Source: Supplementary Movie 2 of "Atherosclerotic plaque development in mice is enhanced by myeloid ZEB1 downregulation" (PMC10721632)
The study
The authors delete Zeb1 in the myeloid cells of mice (Zeb1 ∆M, LysM-Cre) and test what this does to atherosclerosis and to how macrophages handle lipids.

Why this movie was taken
It follows LDL inside living peritoneal macrophages from 6- to 8-week-old Zeb1 ∆M mice; a companion movie shows Zeb1 WT control macrophages. Cells were incubated with pHrodo Green-LDL for 1 h at 4 °C, washed, then filmed at 37 °C in serum-free medium on a confocal microscope (63×/1.4 oil objective). Green is pHrodo Green-LDL: weakly or non-fluorescent at neutral pH outside cells, brighter as pH falls along the route from endosomes to lysosomes. The grey image appears to be transmitted light showing the cells. Single panel, 61 frames over 0–30 min (about 30 s per frame, inferred). No clock or scale bar is visible in the frames supplied.

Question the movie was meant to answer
How does the pHrodo Green-LDL signal behave over 30 min, in level and location, in macrophages without Zeb1?

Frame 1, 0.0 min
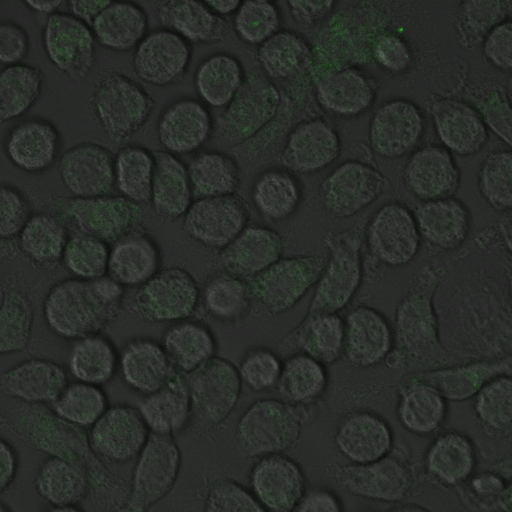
These are living peritoneal macrophages lacking ZEB1, at the start of a pulse-chase of LDL. Macrophages normally bind LDL at surface receptors, internalise it in vesicles and pass it through progressively more acidic endosomes to lysosomes, where its cholesteryl esters are hydrolysed; the freed cholesterol is then re-esterified and stored, or exported. Binding at 4 °C lets LDL dock while largely blocking endocytosis, so warming to 37 °C should release a roughly synchronous wave of uptake. Because pHrodo brightens with acidity, its signal reports both how much LDL a cell holds and how acidic its compartment is. The movie asks whether that signal rises, moves or fades without ZEB1.

At this moment little LDL appears to have reached strongly acidic compartments: most cells carry only faint, fine speckle, some of which may be autofluorescence or detector noise. The macrophages already differ, though. A thinly spread cell near the top and a few others, some elongated, hold more granular signal, and one elongated cell has a small bright cluster, probably early endosomes that acidified during warming or before filming. Most cells are still rounded, with a minority spread or spindle-shaped, consistent with mixed degrees of adhesion. This frame alone cannot show a ZEB1 effect; that needs the wild-type companion.

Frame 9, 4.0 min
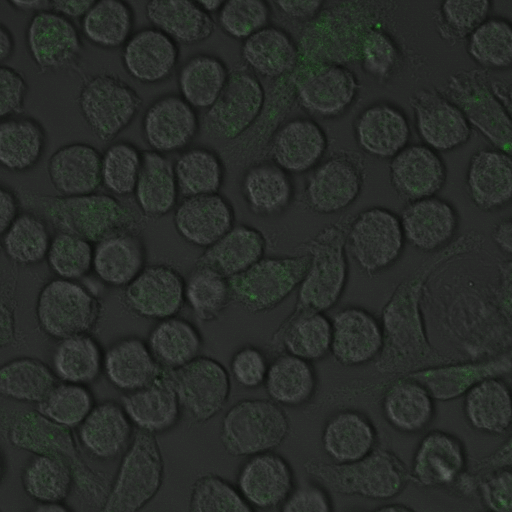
In the first four minutes of warming, the ZEB1-lacking macrophages show little net change in pHrodo-LDL signal: most rounded cells keep the same faint speckle, and the spread cell near the top stays the most granular. That fits the expected timing. In other cells LDL enters early endosomes within minutes, but these are only mildly acidic (about pH 6), and lysosomes are usually reached later, so uptake could be under way without much brightening.

The clearest local gain is in the spindle-shaped macrophage at the centre, where a few brighter puncta emerge near its lower margin by 3.5 min and persist at 4 min. These are probably endosomes fusing or acidifying, though vesicles moving into the focal plane would look similar. The small cluster in the elongated cell at lower right has become looser, consistent with vesicle movement or a focus change rather than LDL degradation. Meanwhile, several cells subtly reshape their edges, so the actin cortex is probably active.

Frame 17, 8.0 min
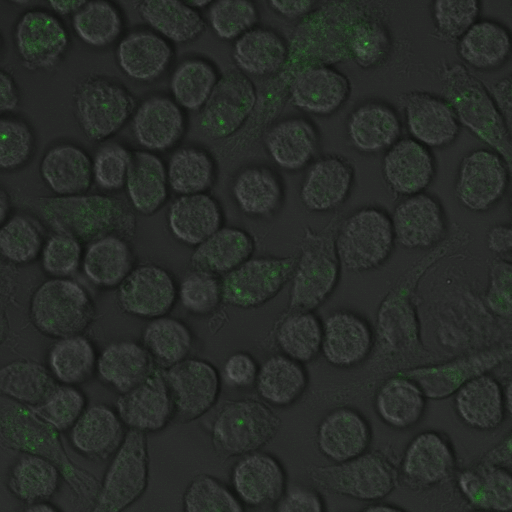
The ZEB1-lacking macrophages now begin to concentrate LDL signal in discrete, bright vesicles, which suggests that the first cargo is reaching more acidic endosomes. The central spindle-shaped cell leads: its single strong punctum becomes a small group of two or three by 6.5 min, and more appear toward its opposite end by 8 min. From about 6.5 min other cells follow, including the rounded cell at upper left, the spread cell at lower left and the oval neighbour of the central cell.

The change from diffuse speckle to fewer, brighter spots fits early endosomes fusing and maturing as the V-ATPase pumps in protons, probably toward late endosomes; without a compartment marker, lysosomal arrival cannot be assigned. Vesicles crossing the focal plane could explain single spots, but less easily the gain across many cells. Many rounded cells remain faint, so the response is uneven, perhaps reflecting differences in LDL binding or maturation rate. Acidification therefore still proceeds without ZEB1, at least in some cells.

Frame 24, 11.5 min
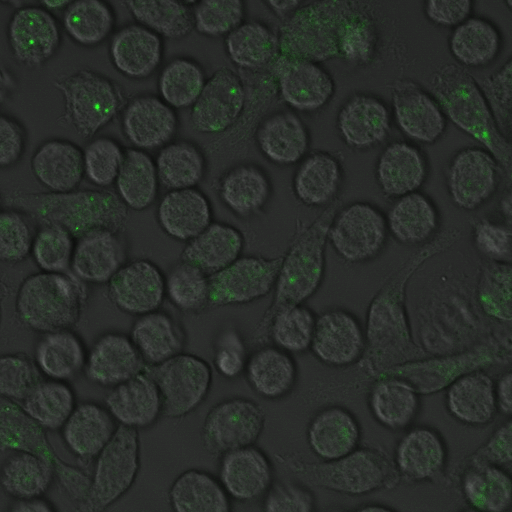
More of the ZEB1-lacking macrophages now concentrate LDL in bright, probably more acidic endosomes, and the central spindle-shaped cell no longer leads. The ruffled, partly spread macrophage goes from one weak spot to two or three strong puncta by 10 min and keeps them. A rounded cell beside the early-responding one gains a punctum that strengthens from 10 min, and the elongated cell at upper right builds a cluster in its tapered end. The early responder now shows a few compact spots instead of many scattered ones, which fits endosome fusion as well as acidification.

Gains are not uniform. The central cell's puncta gather toward one end and soften, and the strong spot in a rounded cell near the bottom dims abruptly between 11 and 11.5 min. Loss that fast more likely reflects a vesicle leaving the focal plane than degraded LDL. Many rounded cells remain faint, so the rise comes from a subset, perhaps those that bound more LDL.

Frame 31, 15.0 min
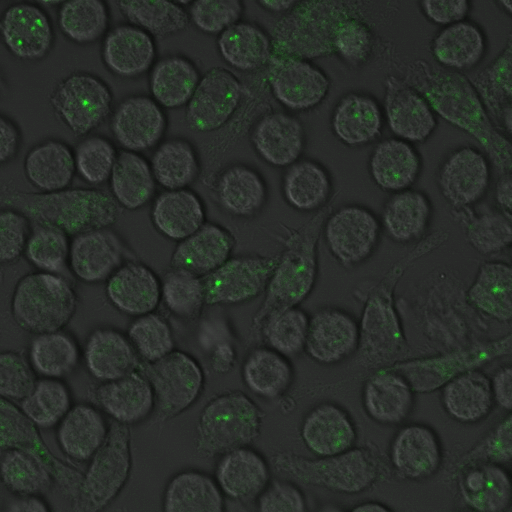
LDL-bearing endosomes are now brightening in previously faint ZEB1-lacking macrophages, so acidification is spreading through the population. The rounded cell at upper left goes from about three puncta to a larger group from 13 min. In the oval cell beside the central pair, a strong punctum appears at one side at 13.5 min and one lies on the opposite side from 14 min, either the same vesicle crossing the cell or a second one coming into view. The central spindle-shaped cell, which had softened, recovers bright puncta at 14.5 min and has one dominant spot by 15 min, while its elongated neighbour holds two or three strong puncta of its own. The triangular and spindle-shaped cells at lower right, and several rounded cells, also gain puncta.

Proton pumping, perhaps with endosome fusion, probably explains this. The ruffled cell keeps one dominant vesicle from 12 min with smaller companions beside it, so its cargo has not merged into one. Losses continue: the early responder's neighbour loses its strong punctum, and the upper-right elongated cell's tapered-end cluster disperses from 13 min. Vesicle movement or focus could explain both, so they are not evidence of LDL clearance. Many cells remain faint.

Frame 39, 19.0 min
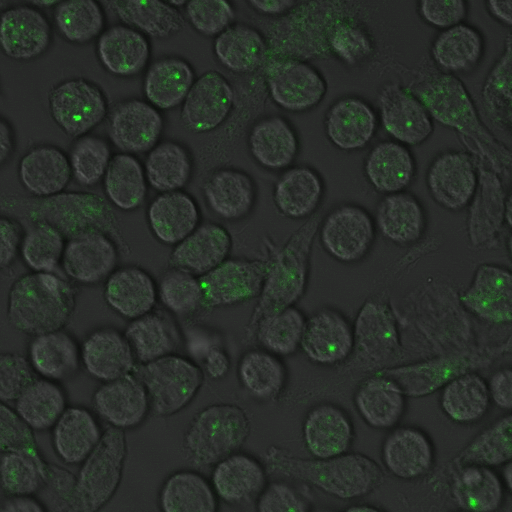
More ZEB1-lacking macrophages now carry LDL in bright, probably acidic endosomes, and some of those already loaded gain more. The ruffled cell changes visibly: a second punctum joins its dominant one at 15.5 min, the two lie together as a bright doublet at 17 min, and several strong puncta are present by 19 min.

Two rounded cells to its right gain strong puncta from about 16.5-17 min; one keeps them, while the other loses its single bright spot by 18 min and shows a different one near its edge at 19 min. Fainter neighbours build small clusters near one edge. Toward the lower right, another rounded cell develops a strong punctum by 19 min, and the cell at the right edge becomes more granular. Staggered binding or endosome maturation could explain this spread.

The oval cell beside the central pair loses its punctum by 15.5 min and does not regain it, while the upper-left cell's puncta become finer. The triangular cell's spot dims at 17.5 min but is strong again by 18.5 min, so vesicle movement remains likelier than LDL clearance.

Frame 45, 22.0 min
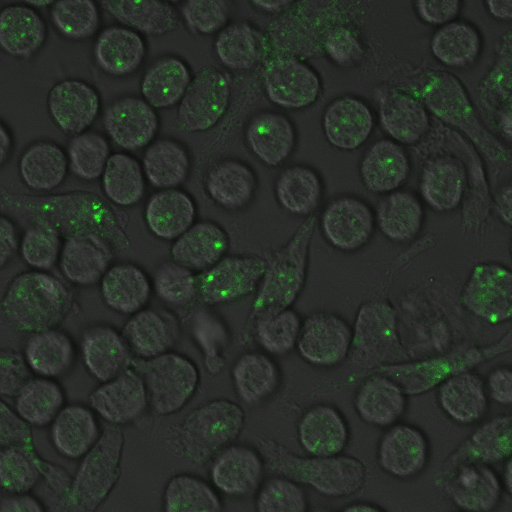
LDL-bearing endosomes keep brightening across the ZEB1-lacking macrophages: the area occupied by bright vesicles grows by about a quarter between 19 and 22 min, although individual cells gain and lose strong spots. In the spread cell at left, diffuse granules give way to discrete puncta from about 20 min and a bright cluster by 22 min, which fits endosomes gathering, fusing and acidifying, probably by transport along microtubules. A previously faint rounded cell at upper centre gains a strong punctum at 21 min and keeps it. The central spindle cell now holds several large bright vesicles, and its elongated neighbour a few smaller ones.

The oval cell regains a strong spot at 21.5 min, which supports vesicle movement or focus over degradation. The upper-right elongated cell builds a new cluster from 20.5 min at its broad end, opposite the tail where its earlier cluster lay, so its cargo is being repositioned or different vesicles have acidified. The ruffled cell fades stepwise to fine speckle by 22 min; vesicle dispersal or movement out of focus is likely, but cargo loss cannot be excluded.

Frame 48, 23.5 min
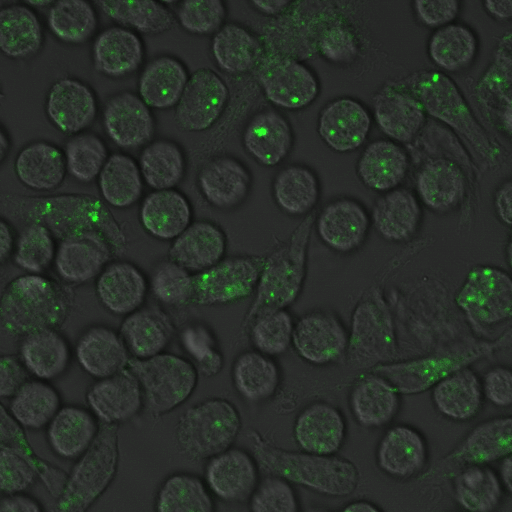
ZEB1-lacking macrophages now accumulate LDL signal in bright, probably acidic vesicles faster than before: the area of bright vesicles grows by about half in 1.5 min, with gains in most cells and few losses, mostly in cells that already held some. The cell at the right edge changes most, going from a few spots over haze at 22 min to many large puncta by 23.5 min, which fits several endosomes acidifying or fusing in parallel. A rounded cell at upper right of centre gains several strong puncta from 22.5 min and keeps them, and its lower neighbour gains a smaller one. In the lower-right spindle cell, a hazy patch resolves into separate vesicles.

The oval cell shows how signal can vanish without LDL being degraded: its strong punctum blurs and widens at 22.5 min, is a soft patch at 23 min and is gone by 23.5 min. That sequence suggests a vesicle drifting out of focus, although dispersal could look similar. The upper-centre cell's cluster dims at 22.5 min, when the whole field is slightly softer, but returns larger, with a second punctum near its lower edge. Several rounded cells stay faint, so loading remains uneven.

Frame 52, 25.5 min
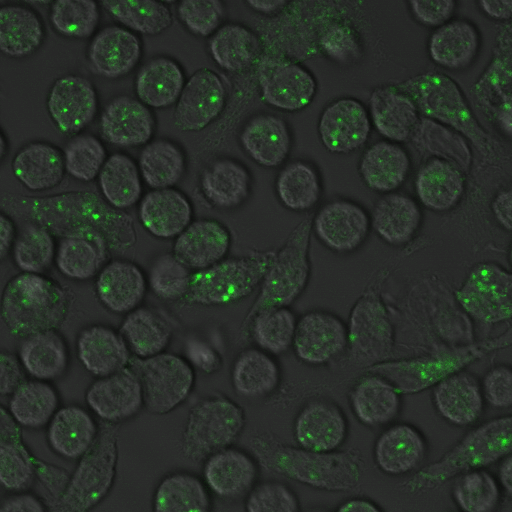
LDL signal in the ZEB1-lacking macrophages is still rising, more slowly: bright vesicles become more numerous and their total area grows by about a fifth, so acidification continues while cargo is re-sorted within cells. The central spindle cell shows this best: haze at 23.5 min resolves into several compact, bright vesicles by 24.5-25 min, which persist. Endosome fusion with further acidification probably explains this, although a focus shift could contribute. Its elongated neighbour keeps only small puncta. Rounded cells at upper left also gain or strengthen puncta by 25-25.5 min.

Signal elsewhere disperses or drops. The upper-centre cell's large cluster separates into two spots at 24.5 min and leaves one by 25 min, while the right-edge cell's large puncta give way to more, finer ones. The oval cell regains a strong punctum at 25 min and loses it 30 s later, which further favours vesicle movement through focus over degradation.

The spread cell at left, whose margin has already ruffled, pushes out a larger thin membrane fold from 24 min, probably actin-driven, as its vesicle cluster loosens; the two need not be linked.

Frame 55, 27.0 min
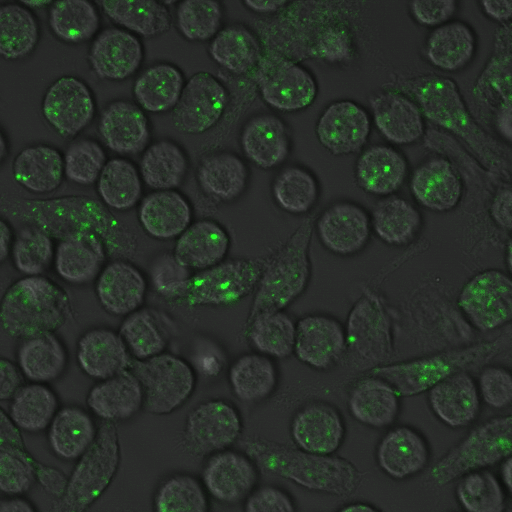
LDL-bearing endosomes are still brightening late in the chase in some ZEB1-lacking macrophages, while signal disperses in others; the population's rise is levelling off, so this stretch shows mainly redistribution. Two adjoining rounded cells to the right of centre gain most: one goes from faint speckle at 25.5 min to a cluster at 26 min and several strong puncta by 27 min, and its neighbour's haze resolves into bright vesicles. Continued acidification and fusion probably explain this, though a focus shift could contribute. In the central spindle cell, compact puncta give way to fewer, larger patches from 26.5 min, consistent with vesicles clustering or fusing.

The spread cell at left now has small vesicles toward its recently extended margin, so cargo is not simply converging on the cell centre. Two rounded cells near it lose edge puncta, by 26 and 26.5 min, and the right-edge cell's signal becomes finer. These losses are abrupt enough that movement out of focus remains likelier than degradation.

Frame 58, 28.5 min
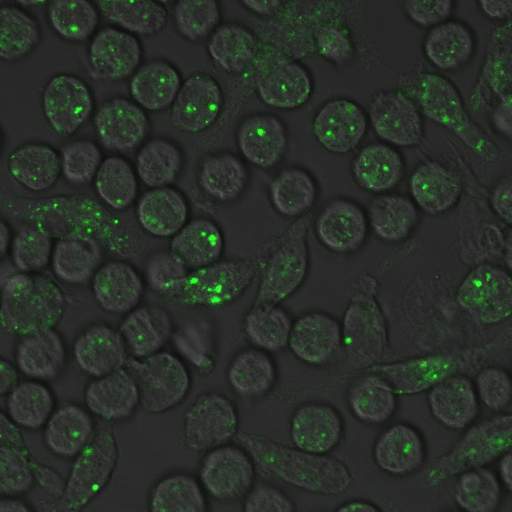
Near the end of the chase, LDL-bearing vesicles are still moving, clustering and brightening in ZEB1-lacking macrophages, with no clear population-wide rise or fall. The oval cell above the central spindle cell gains steadily: one strong punctum becomes a touching pair by 28 min and a larger cluster with a separate spot by 28.5 min, probably acidic vesicles gathering there. The right-edge cell again concentrates its signal into large puncta from 28 min. In the central spindle cell itself, broad patches resolve into compact vesicles, so their earlier merging was probably clustering or blur rather than fusion. Its elongated neighbour, by contrast, fades toward diffuse speckle.

In the upper-right elongated cell, signal spreads from two clusters into the long tail by 28 min, consistent with vesicle transport, though the tail may have entered focus. A cell at upper left of centre loses its bright puncta at 28 min and shows strong spots again 30 s later, too fast for degradation and fresh uptake. A lower-left rounded cell's spot likewise softens at 28 min and is strong again at 28.5 min, so brief dimming is weak evidence of clearance.

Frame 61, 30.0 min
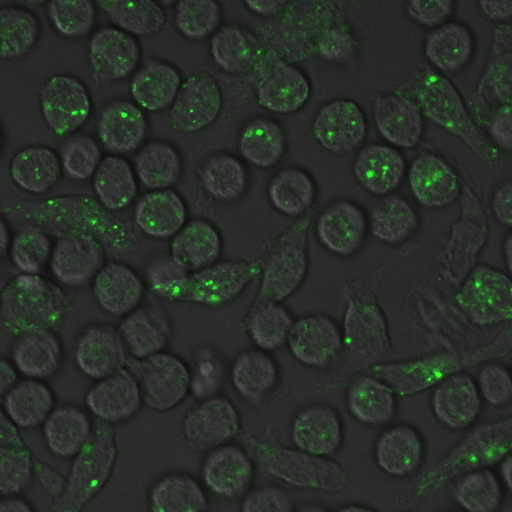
The ZEB1-lacking macrophages end the chase with LDL cargo still in mobile, probably acidic vesicles: most cells hold more and brighter puncta than at the start, while some remain faint. The adjoining rounded cells right of centre strengthen again by 30 min, one with several large puncta, the other with broad bright patches. In the central spindle cell, bright vesicles now lie at both tapered ends, where smaller ones had been visible earlier, consistent with outward transport, while its elongated neighbour has faded to fine speckle. An upper-left cell shows puncta joined by a thin line, perhaps a tubular endosome or a vesicle moving along a microtubule.

The oval cell's cluster breaks into separate puncta by 29.5 min and leaves faint granules at 30 min, so the gathering I described was transient; dispersal and focus could both contribute.

Acidification thus proceeds without ZEB1, with no clear population-wide loss. Because pHrodo may stay bright after LDL lipids are hydrolysed, persistence does not show failed degradation; judging ZEB1's role needs quantification against wild type.

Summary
Macrophages bind LDL at surface receptors, internalise it and pass it through increasingly acidic endosomes toward lysosomes. The 4 °C step lets LDL dock with little uptake, and warming releases it into the cell. In these ZEB1-lacking macrophages, pHrodo-LDL began as faint speckle (0 min), with more granular signal in a few cells, and changed little by 4 min. From about 6.5-8 min, discrete bright vesicles appeared in several cells, probably endosomes acidifying and perhaps fusing. Between 11.5 and 22 min more cells joined, at different times. The rise was steepest from about 22 to 26 min, when the area of bright vesicles nearly doubled, and then levelled off; vesicles kept moving, gathering and dispersing to 30 min. Cells followed different courses. The central spindle cell led early, dimmed at about 9-13 min, then recovered to be among the brightest at the end, while its elongated neighbour peaked mid-movie and faded. The early responder at upper left thinned to fine speckle, the adjoining rounded cells right of centre brightened late, and the oval cell lost its cluster. Some rounded cells stayed faint throughout.

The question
Without ZEB1, pHrodo-LDL signal rises over 30 min and shifts from faint, diffuse speckle to bright puncta. Comparing 0, 11.5, 22 and 26 min shows the rise; 26 and 30 min show a plateau with redistribution and no clear overall fall. Of 26 cells followed through the movie, 24 ended brighter. Puncta lie both near cell edges and deeper inside, without consistent convergence on the cell centre. The movie answers the question partly. The direction is clear, but one optical plane and small focus changes limit per-cell values. Uptake and acidification cannot be separated, lysosomes are unmarked, and hydrolysis is not reported. In the wild-type companion, signal also rises into puncta and levels off, at about 21 min. That field has fewer cells and a dimmer image, and there is one movie per genotype, so the smaller rise there does not by itself show a ZEB1 effect.

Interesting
First, neighbouring cells differ greatly in loading, and some spread or elongated cells are among the brightest at 30 min, as are some rounded ones. Macrophage subtype, incomplete LysM-Cre deletion, LDL binding or non-macrophage cells could explain this. I am confident of the variation, but not of a link to shape. Staining for ZEB1, LDL receptor and subset markers after filming would test it.

Second, the thinly spread cell near the top is granular at 0 min yet still mostly finely speckled at 30 min. Its LDL may be stalled in early endosomes, or the cell may be unhealthy or autofluorescent. Confidence in its cause is low; unlabelled controls, a viability dye and Rab5 or LAMP1 markers would help.

Third, strong puncta vanish and return within 30 s to a few minutes, as in the oval cell. Movement through focus is likeliest, with moderate confidence, though changing vesicle pH is possible. Fast z-stacks with a pH-insensitive second LDL dye would distinguish these.

